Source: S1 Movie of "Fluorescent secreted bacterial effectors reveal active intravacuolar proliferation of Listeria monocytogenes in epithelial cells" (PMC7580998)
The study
The authors tag proteins secreted by bacteria with FAST, a small protein tag that fluoresces when it binds a membrane-permeant dye (HBR-3,5DM) supplied in the medium, and use it to follow infection of human epithelial cells by Listeria monocytogenes live.

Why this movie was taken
It tests whether the tag can be used to detect a bacterial secreted protein in host cells by live microscopy. LoVo cells (human colon adenocarcinoma) are infected with Listeria constitutively producing SP-FAST, which is FAST fused to the secretion signal peptide of listeriolysin O. Gentamicin in the medium kills extracellular bacteria. Spinning disk confocal microscopy; a single greyscale panel, most likely the FAST channel (the file does not label it), so brightness should report FAST bound to its dye, over some non-specific background. Bacteria and cell outlines have no separate marker here. The frames are probably maximum projections of a z-stack. The printed clock runs from 120 to 865 min, consistent with time post-infection, about 5 min per frame. Scale bar 10 µm.

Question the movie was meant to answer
Can FAST secreted by the bacteria be detected in infected cells, and where and how does its signal change over time?

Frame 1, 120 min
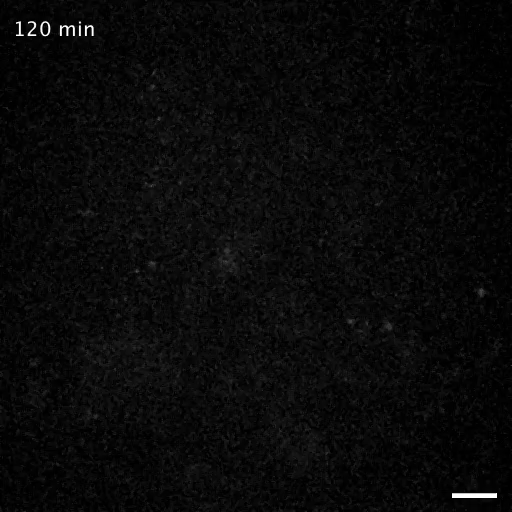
The system is a human gut epithelial layer, LoVo cells, carrying *Listeria* that make SP-FAST all the time. In other work, *Listeria* enters such cells largely through InlA binding E-cadherin, breaks its entry vacuole with listeriolysin O, divides in the cytosol and spreads on actin tails. The listeriolysin signal peptide should send FAST unfolded through the bacterial Sec channel. It then refolds outside and lights up on binding the dye, which crosses membranes. Because FAST has no signal of its own to hold it in one place, it could fill a vacuole while the membrane is intact, or dilute through the cytosol once it is free. Gentamicin kills bacteria outside the cells, so growing signal should come mainly from intracellular ones.

At 120 min the host cells hold no secreted FAST that stands out from background: no cell is filled or outlined. Only a few faint, micrometre-sized spots and one weak hazy patch near the centre rise above the noise. The spots could be single bacteria or vacuoles with a little FAST, but dye in lipid-rich organelles or autofluorescence would look alike. Bacterial numbers are probably still low, with secreted protein too scarce or too dilute to see. Whether any spot grows, or a whole cell brightens, will help separate these possibilities.

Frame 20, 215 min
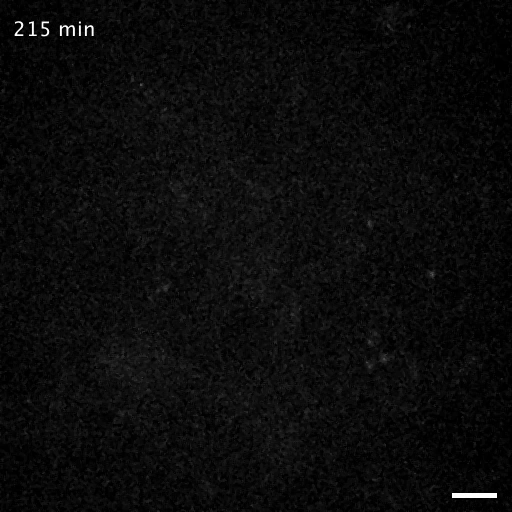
The infected cells still hold no build-up of secreted FAST that stands out at 215 min: no cell has filled and no vacuole has become bright. In an epithelial monolayer studied elsewhere, intracellular *Listeria* doubled about every 80 min (PMC11838505), so these 95 min could allow little more than one doubling. If growth here is similar, the bacteria are probably still too few, or their FAST too diluted, to detect.

The spots persist without steadily brightening, which weakens the idea that they are vacuoles filling with FAST. The isolated one on the right drifts about 11 µm, near 0.1 µm/min, while the small cluster beside it shifts a few micrometres in another direction and rearranges. Because the directions differ, host cells or their organelles are probably moving, rather than the stage. Net drift this slow gives no sign of actin-tail motility, which runs at micrometres per minute, although short bursts could be missed. Cells infected with bacteria lacking FAST, in another movie of this study, show similar specks in the same channel, so autofluorescent or dye-binding organelles now seem likelier; quiet bacteria remain possible. The central haze weakens by almost half but persists, so it shows no sustained build-up of secreted FAST.

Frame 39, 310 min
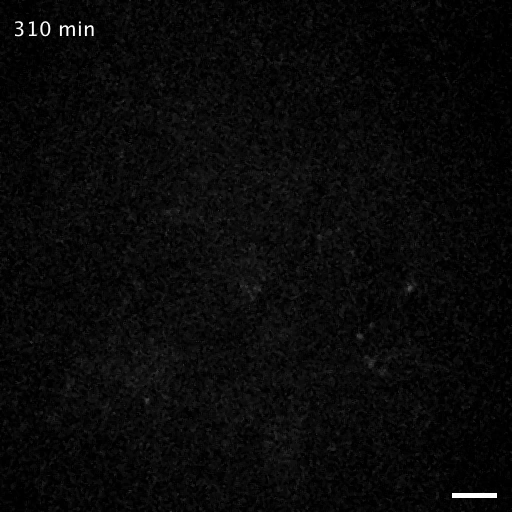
The infected cells still show no build-up of secreted FAST at 310 min: none has filled and no vacuole has brightened. The spots now look less like growing bacteria. The cluster on the right holds about three or four faint spots throughout, shifting only a few micrometres among themselves, whereas *Listeria* doubling about every 80 min (PMC11838505) would have doubled at least twice since 120 min. The isolated spot drifts about 5 µm inward without steadily brightening, at a pace that fits organelles carried by slow host-cell movement. Non-dividing bacteria, or bacteria too dim to see, are not excluded.

The central haze stays as a weak, grainy patch, and similar dim patches persist at lower left and below, none of them rising steadily. These are probably low cell-associated background, such as dye in membranes or autofluorescence, though trace FAST is possible. Secretion may already be under way, but any FAST remains below what can be distinguished here.

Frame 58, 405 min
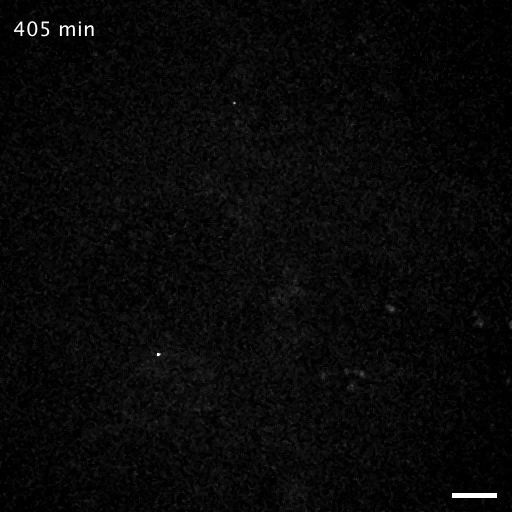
The infected layer still shows no detectable build-up of secreted FAST at 405 min: no cell fills and no vacuole brightens. What changes is the position of the host material. The isolated spot and the small cluster both travel about 6-8 µm down and leftward, a few further faint spots enter from the right edge, and the central haze shifts several micrometres the opposite way. Movement in opposing directions argues against stage drift alone and fits LoVo cells slowly crawling or rearranging, probably carrying organelles with them, though without outlines this is inferred.

The cluster still holds about four dim spots, with no clear multiplication, so autofluorescent or dye-rich organelles remain the likelier identity. Two very sharp, bright points appear only at 405 min; so small and sudden, they are probably detector hits rather than bacteria starting to secrete. *Listeria* could still be growing here, with their FAST too dilute to detect.

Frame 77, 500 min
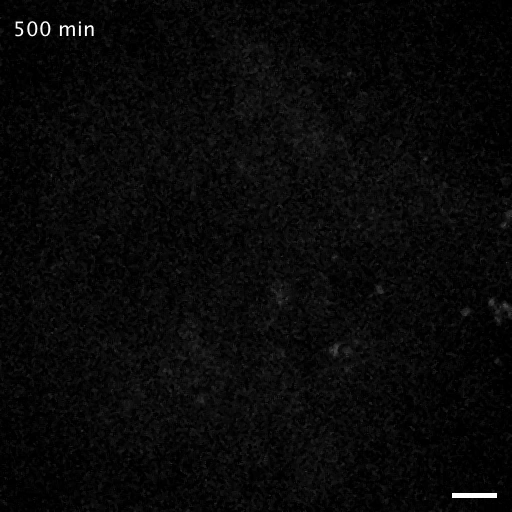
Secreted FAST probably begins to build up in a first host cell during this interval, though very faintly. A band across the upper middle, flat until about 430 min, rises slowly to roughly one and a half times its earlier level by 500 min, while the areas on either side do not change. It is becoming a slanting, cell-shaped streak with one fairly sharp edge, which fits a cytosol gaining soluble FAST better than random background. Slow thickening of the cell, or a change in autofluorescence, could add to it. No other cell clearly fills yet.

At the right edge, one or two spots become a grape-like group of about five between 435 and 485 min, then hold. *Listeria* microcolonies could look like this, but the group also shifts inward by about 2 µm, so a host cell may simply be bringing more organelles into view.

The isolated spot and the older cluster move about 5-7 µm upward and slightly left, while the central haze barely shifts, which again fits cell rearrangement. That cluster draws together, at times into an arc around a dim centre, without clearly multiplying. Its spots are probably vesicles or lysosome-like bodies holding dye or autofluorescence. The two sharp points at 405 min were gone by 410 min, supporting detector hits.

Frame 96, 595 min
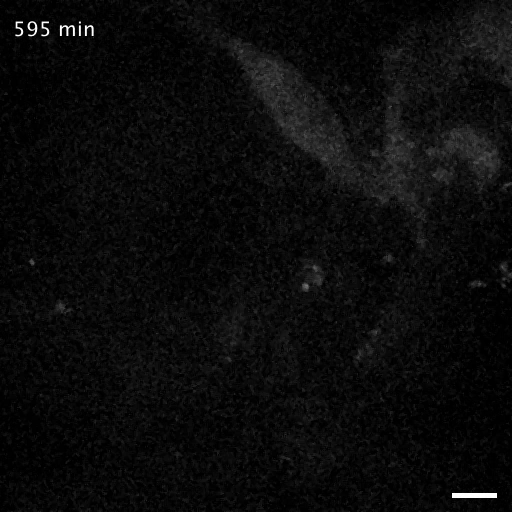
Secreted FAST is now clearly building up inside host cells. The streak that emerged by 500 min proves to be a spindle-shaped cell about 40 µm long, and it brightens steadily to roughly three times that level above background by 595 min. Its signal is smooth, without bright bacteria or an obvious dark nucleus, which fits FAST spreading through the cytosol. So small a protein (about 14 kDa, PMC5618792) could also pass nuclear pores. Intracellular *Listeria* are probably now secreting faster than FAST is lost, although stress-related autofluorescence or dye uptake could also brighten a cell.

Adjoining cells follow: a branched area and a rounded body at the right brighten from about 550 min, then another region at the upper right by 595 min. The rounded body becomes crescent-shaped, so these cells are also changing shape. Bacterial spread could explain the sequence, as could separate infections; no bacteria are seen crossing.

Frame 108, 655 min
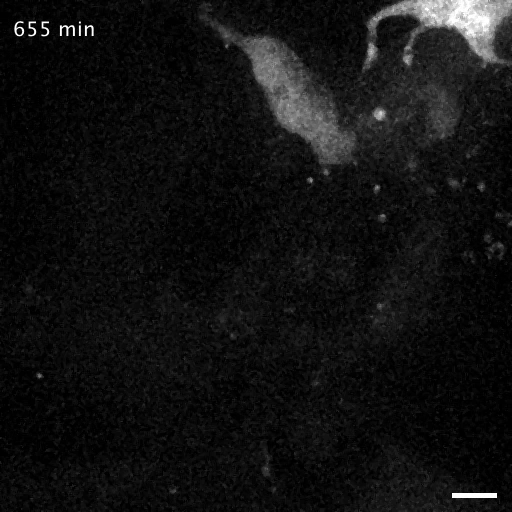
Secreted FAST is now building up cell by cell, at very different rates. The upper-right cell, barely above background at 595 min, passes the spindle cell by 605 min and stays the brightest, levelling off from about 645 min. The spindle hardly gains until 615 min, then brightens almost threefold by 655 min, while the crescent-shaped body stays dim. Bacterial loads probably differ. The signal stays smooth and ends sharply at each cell's edge, which fits cytosolic FAST held in by a largely intact plasma membrane.

Both bright cells are also pulling in, and this matters for reading their brightness. The visible part of the upper-right cell shrinks to about a third of its area from 600 to 655 min while becoming some six times brighter, yet its summed signal only doubles. Contraction, or movement partly out of view, therefore probably supplies much of the rise and new secretion the rest. The spindle shortens by about 7 µm, mostly at its lower end, but its summed signal also doubles, so it is truly gaining FAST.

The upper-right cell forms concave edges with thin, beaded extensions resembling retraction fibres. The branched area breaks into strands and spots from 600 min, so it was probably partly such extensions. The scattered spots, including one about 2-3 µm wide, could be shed fragments, vesicles or bacteria; their abrupt appearance alone is not evidence of bacterial spread.

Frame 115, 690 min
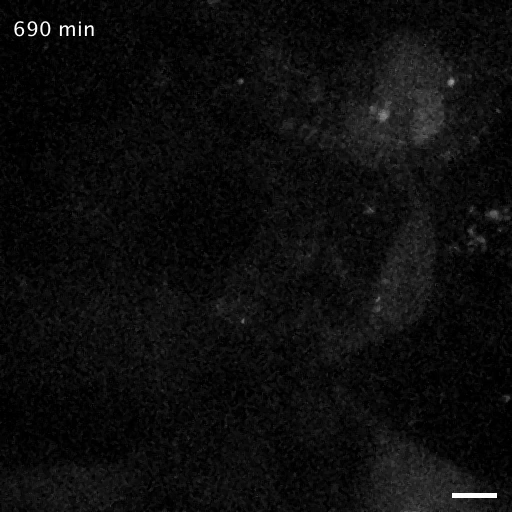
The two brightest cells abruptly lose their secreted FAST, most likely because their plasma membranes fail and the small, soluble protein leaks into the medium. The spindle cell brightens until 675 min; by 680 min it has lost more than half its signal and is broader and rounder, without its thin upper process, and by 690 min it is almost gone. The upper-right cell develops a round, vacuole-like hole about 3 µm wide, stays bright to 680 min, then dims, rounds and drops its extensions by 685 min and is empty at 690 min. Swelling followed by rapid loss fits lytic death, perhaps from bacterial burden or listeriolysin O, though no membrane dye confirms it. Detachment or movement out of focus could contribute.

Bleaching or dye loss across the field is unlikely, because neighbouring cells keep gaining signal: an elongated cell below and another at the lower right edge. The crescent-shaped body I treated as a cell now looks like a brighter part of a larger rounded cell, possibly its nucleus or a thicker region.

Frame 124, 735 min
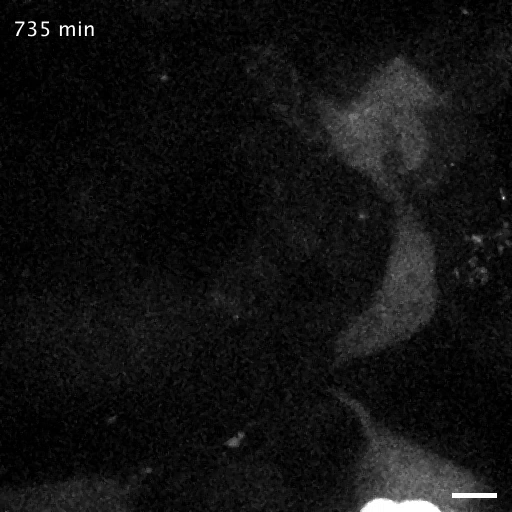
Three surviving host cells keep accumulating secreted FAST, while the two that emptied do not recover, as expected if their membranes failed for good. The upper rounded cell, the elongated cell below it and the lower-right cell all brighten steadily and smoothly, so delivery by intracellular *Listeria* probably still outpaces loss. The group of spots at the right edge does not brighten with them, further suggesting organelles.

These cells also change shape: the upper one becomes angular and sharp-edged, and the lower-right one gains a thin, tapering process, which fits contraction that leaves tethers. That could concentrate the signal too. A narrow neck now links the upper and elongated cells, by contact or overlap; no bacteria are seen crossing. The crescent loses its contrast as the surrounding cell catches up beside a dark gap, so it is less likely to be a nucleus selectively enriched in FAST.

From 720 min a saturated, two-lobed body about 18 µm wide enters at the bottom edge. Its abrupt arrival suggests a dead, rounded cell or autofluorescent debris moving in, rather than gradual secretion.

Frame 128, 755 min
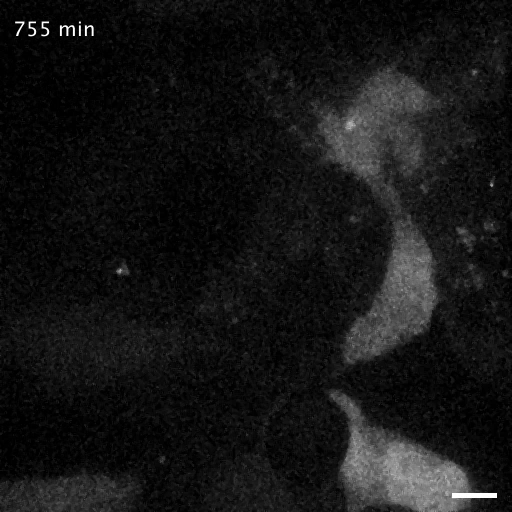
The surviving host cells keep filling with secreted FAST, and their rates diverge further. The lower-right cell, already the brightest of the three, gains about two-thirds in brightness over 20 min and the elongated cell almost as much. The upper cell brightens more modestly while it shrinks, so it may be concentrating FAST rather than receiving much more. A cell at the lower left edge also brightens slowly. Unequal bacterial loads are the likely reason. FAST reaches into the lower-right cell's process, as expected for a small protein diffusing freely through cytosol.

That process thickens into a blunt-ended stalk, the cell's flank becomes concave, and the elongated cell's lower tip draws back slightly. Beside the concave flank lies a dark area about 18 µm across. Its faint rim runs into a dim cell at the bottom edge, so it is probably that cell's thin, curved process passing around an unlabelled neighbour.

A compact bright spot sharpens in the upper cell by 750-755 min; it could be a bacterium, a vesicle or overlying debris. The saturated body dims in place at 745 min and is gone by 750 min, through leakage or by leaving the imaged volume; inert debris alone is now less certain.

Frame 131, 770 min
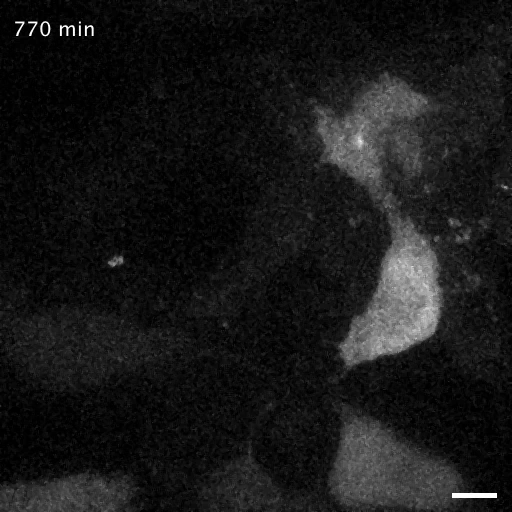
The lower-right cell has switched from gaining secreted FAST to losing it, probably because its plasma membrane is starting to fail. It dims from 760 min onward while its stalk fades and merges into a broader, smoother, triangular body whose flank bulges into the dark area beside it. Its visible area grows by about 15%, but its summed signal falls by nearly a third, so dilution by swelling alone does not account for the loss and leakage is the likely reading. Part of the cell lies outside the field. Bleaching across the field cannot explain it, because the elongated cell just above brightens and becomes the brightest.

That elongated cell gains summed signal as well as area, which fits continued bacterial secretion, with thickening as a possible contributor. A faint tether remains at its lower tip.

The upper cell brightens a little as it pulls in. In its deepening notch the former crescent is left behind as a separate dim body, so the crescent probably belonged to a rounded neighbour lying against it. The upper cell's compact spot fades at 760 min, then reappears about 4 µm away, which does not distinguish a bacterium from a vesicle.

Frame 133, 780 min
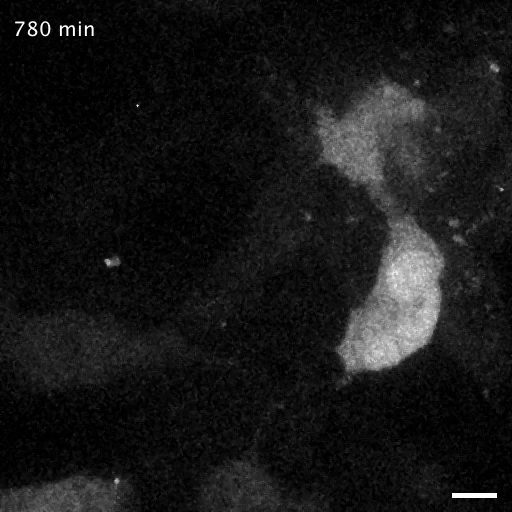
The lower-right host cell completes its lysis, the third to empty of secreted FAST. By 775 min its triangular body has rounded into a smooth, dimmer dome, and by 780 min almost nothing remains. Dimming from 760 min, then rounding and sudden loss, supports the earlier reading of a leaking membrane that finally fails, with swelling as its cytoskeletal anchorage gives way. Lifting out of the imaged volume could still contribute.

The elongated cell gains strongly until 775 min, then levels off, very slightly dimmer by 780 min. Its membrane probably still largely holds, but delivery no longer outpaces loss. An oval zone about 10 µm across becomes brighter in its upper half, above a slightly darker band. Its size fits a nucleus: FAST is small enough to enter, and nuclei lack the membranous organelles that exclude it from part of the cytoplasm. A thicker region would look similar. Its lower tip extends a short tether at 775 min, then blunts.

The upper cell holds roughly steady, but its compact spot is lost, so that spot was not a lasting, growing bacterial focus.

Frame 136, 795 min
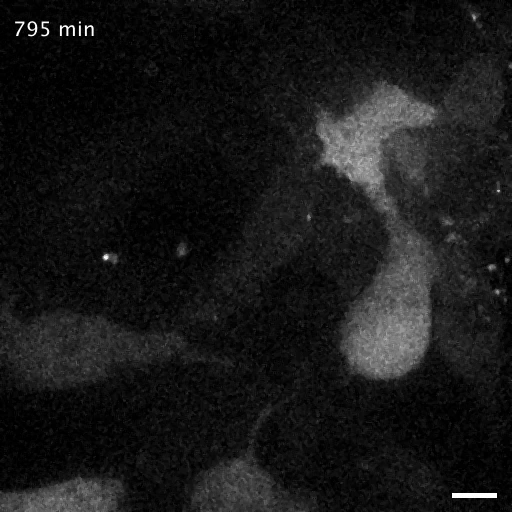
The elongated host cell now starts down the path its neighbours took: after a long build-up it begins losing secreted FAST, probably through a leaking plasma membrane. It dims slightly at 785 min and clearly by 790-795 min, while its angular lower end rounds and its tether fades, leaving a smooth pear shape. Swelling that dilutes FAST would contribute, but it has not emptied, so final rupture is not yet seen. The bright oval zone blends into the rest, as expected if nucleus and cytoplasm shift together, or if cell thickness evens out.

The upper cell brightens over the same minutes and draws into sharp points. Small proteins cross a cell within minutes at most, so these opposite trends argue that the neck is not an open cytoplasmic bridge.

Infected cells at the left and bottom also gain signal. Thin processes on two of them become easier to follow, probably because FAST is filling them rather than because they are growing.

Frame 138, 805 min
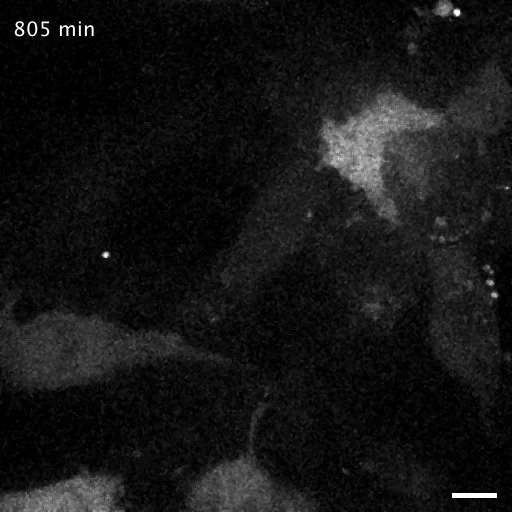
The elongated host cell completes its lysis, the fourth to empty of secreted FAST. At 800 min it is a rounder, dimmer drop with its upper end drawn down into the body; by 805 min nearly all its signal is gone. Slow dimming and swelling followed by loss within 5 min again fits a leaking plasma membrane that finally ruptures, releasing soluble FAST and probably exposing any bacteria inside to gentamicin. A hazy patch about 6 µm wide remains where the cell body lay, perhaps dye in the corpse or a little FAST still held with bacteria.

The upper cell stays bright, its former neck now a blunt stump. Its survival confirms that the two cytoplasms were not continuous by the time of rupture, so death did not pass through the neck.

To the right of the emptied cell, a dim elongated cell stands out more clearly. It may be starting to accumulate FAST, though losing its bright neighbour also makes it easier to see.

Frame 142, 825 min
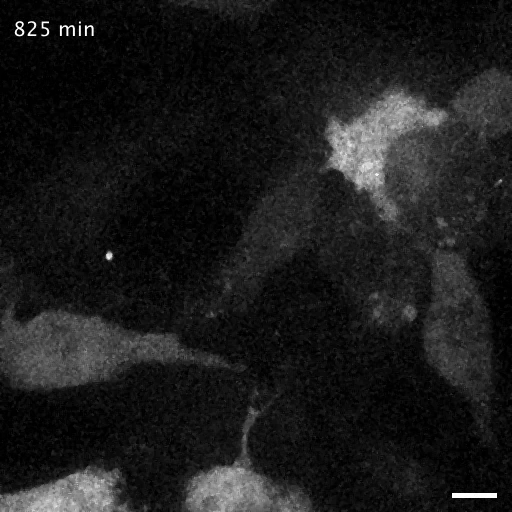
A new wave of host cells is accumulating secreted FAST, and none empties in this interval. The dim elongated cell at the right brightens by about two-fifths between 805 and 825 min, well after its bright neighbour was lost, so it is truly gaining signal and was not just easier to see. It also narrows into a sharp-edged spindle, and contraction probably concentrates FAST that its bacteria keep delivering. A few spots along its outer edge disappear one by one by 820 min without interrupting the rise. They were more likely debris or vesicles than the main source of FAST.

The bottom cell gains fastest, almost doubling in 20 min; the left cell gains about two-thirds, the bottom-left cell about half, and the far upper-right cell about a third. The bottom cell draws back from its process, leaving a thinner tether with a forked tip, as in retraction. The upper cell stays bright and intact, and a rounded neighbour against its concave side stays much dimmer. A patch 2-3 µm wide inside the upper cell brightens by 820-825 min, perhaps a vesicle, a bacterial focus or a thick spot.

The lysed cell's haze resolves into a few round spots, probably remnants or debris.

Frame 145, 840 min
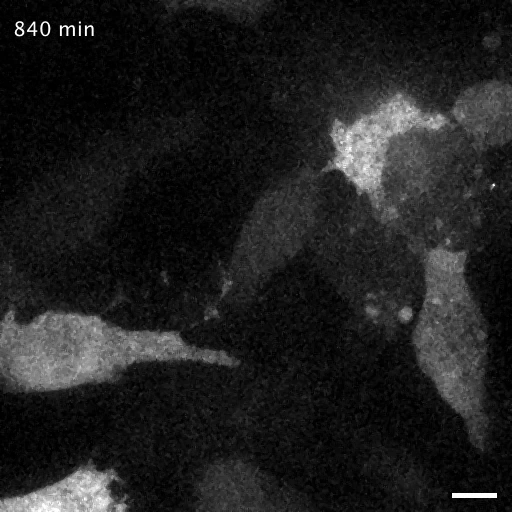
A fifth host cell, the one at the bottom with the forked tether, loses most of its secreted FAST, and its plasma membrane has most likely failed. It is at its brightest at 830 min; by 835 min it is smoother and has lost about two-fifths of its brightness, its tether giving way to faint round swellings, and by 840 min only a weak dome remains. This is about as abrupt as the first two cells, whereas the lower-right and elongated cells dimmed for some 20 min before emptying, so leaks probably open at different rates in different cells. Movement out of the imaged volume could contribute.

Its neighbours keep gaining FAST. The left cell and the right-hand spindle brighten steadily, the left cell's process shortening slightly to a blunt tip. A dim elongated cell below the upper cell becomes better defined, with a beaded lower end, so it is probably at an earlier stage of accumulation. The bottom-left cell brightens and gains dark gaps at its edge.

The upper cell stays bright and its cytoplasm turns finely mottled, perhaps where organelles or small vacuoles exclude FAST. Its stump shrinks; its patch fades, so it was not a lasting bacterial focus.

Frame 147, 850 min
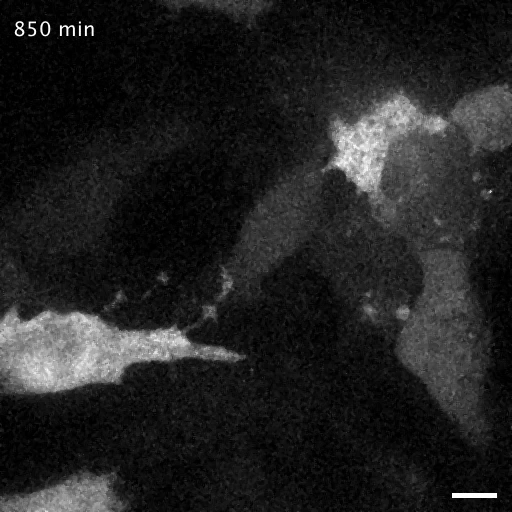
Two more host cells switch from gaining secreted FAST to losing it, probably because their plasma membranes begin to leak. The right-hand spindle is at its brightest, but already smoother, at 845 min. By 850 min it is clearly dimmer and broader, its flank bulging about 4 µm toward the lysed cell's remnants and its lower tip fading. The bottom-left cell also peaks at 845 min with its spikes and dark gaps; within 5 min it loses about two-fifths of its brightness and its edge becomes blunter. Neither has emptied, so swelling could account for part of the dimming. The fifth cell's leftover dome is gone by 845 min, completing its loss.

The left cell brightens throughout and gains a scalloped edge, so its bacteria probably still deliver FAST while it contracts. A dimmer oval inside it may be the nucleus, which would weaken my suggestion that nuclei look brighter, though uneven thickness is possible. Beaded strands beside it sharpen, resembling retraction fibres. The upper cell holds its brightness and stays finely mottled.

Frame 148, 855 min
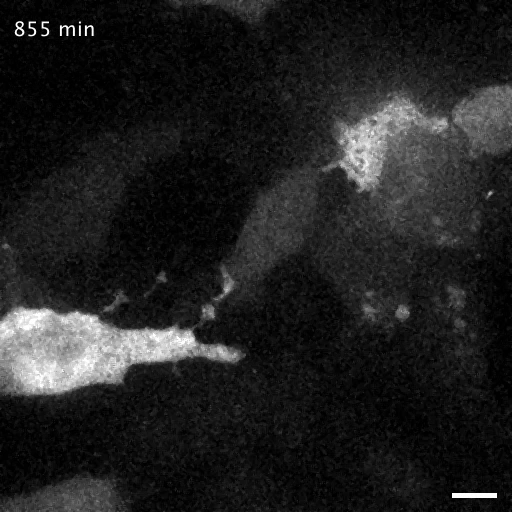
The right-hand spindle completes its lysis, the sixth host cell to empty of secreted FAST. Its dimming and bulging at 850 min are followed within 5 min by loss of almost all signal, so its plasma membrane probably ruptured. A few dim round spots remain, perhaps vesicles, blebs or bacteria. The bottom-left cell halves in brightness again and smooths into a dome, so it is probably leaking without having fully ruptured.

The left cell still brightens, and its process ends more bluntly. The dimmer oval inside it persists, which favours a nucleus holding less FAST than the thicker cytoplasm around it, although uneven thickness alone could do this.

The upper cell, finely mottled for some 20 min, now shows more distinct small dark holes and dims slightly, while a tether about 4 µm long remains at its edge. The holes may be swelling vacuoles or organelles that exclude FAST; a larger round hole preceded emptying in one earlier cell, so this one may be nearing membrane failure. The rounded neighbour in its notch, about 20-25 µm across, stands out better but stays dim, perhaps accumulating FAST slowly. The far upper-right cell brightens and rounds up, leaving a narrow gap between it and the upper cell.

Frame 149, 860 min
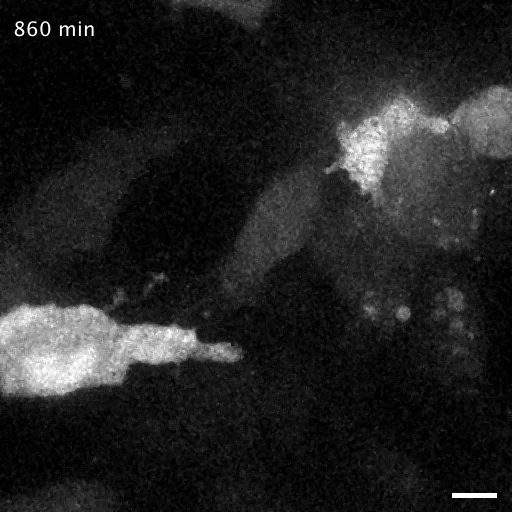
The bottom-left cell becomes the seventh host cell to lose nearly all its secreted FAST. After dimming from 850 min, its smooth dome falls to a trace by 860 min, most likely because its leaking plasma membrane has now ruptured.

The left cell stays bright but no longer clearly gains signal. Its upper flank becomes rounder and smoother, bulging a micrometre or two, and FAST now looks strongest in one patch of its lower half. The dimmer oval I favoured as a nucleus loses its outline, so uneven thickness is now the likelier cause. Rounding came before emptying in other cells, so this may be early swelling, but no leak is evident.

The beaded strand between this cell and the dim elongated cell disappears, leaving one faint spot; it probably retracted, broke or lost its FAST.

The upper cell recovers the brightness it lost at 855 min, its holes become less distinct, and it keeps its short tether. Its membrane therefore probably still holds, despite the holes I read as a possible warning. The far upper-right cell brightens by about a third as it shrinks and rounds, so contraction probably accounts for most of its rise.

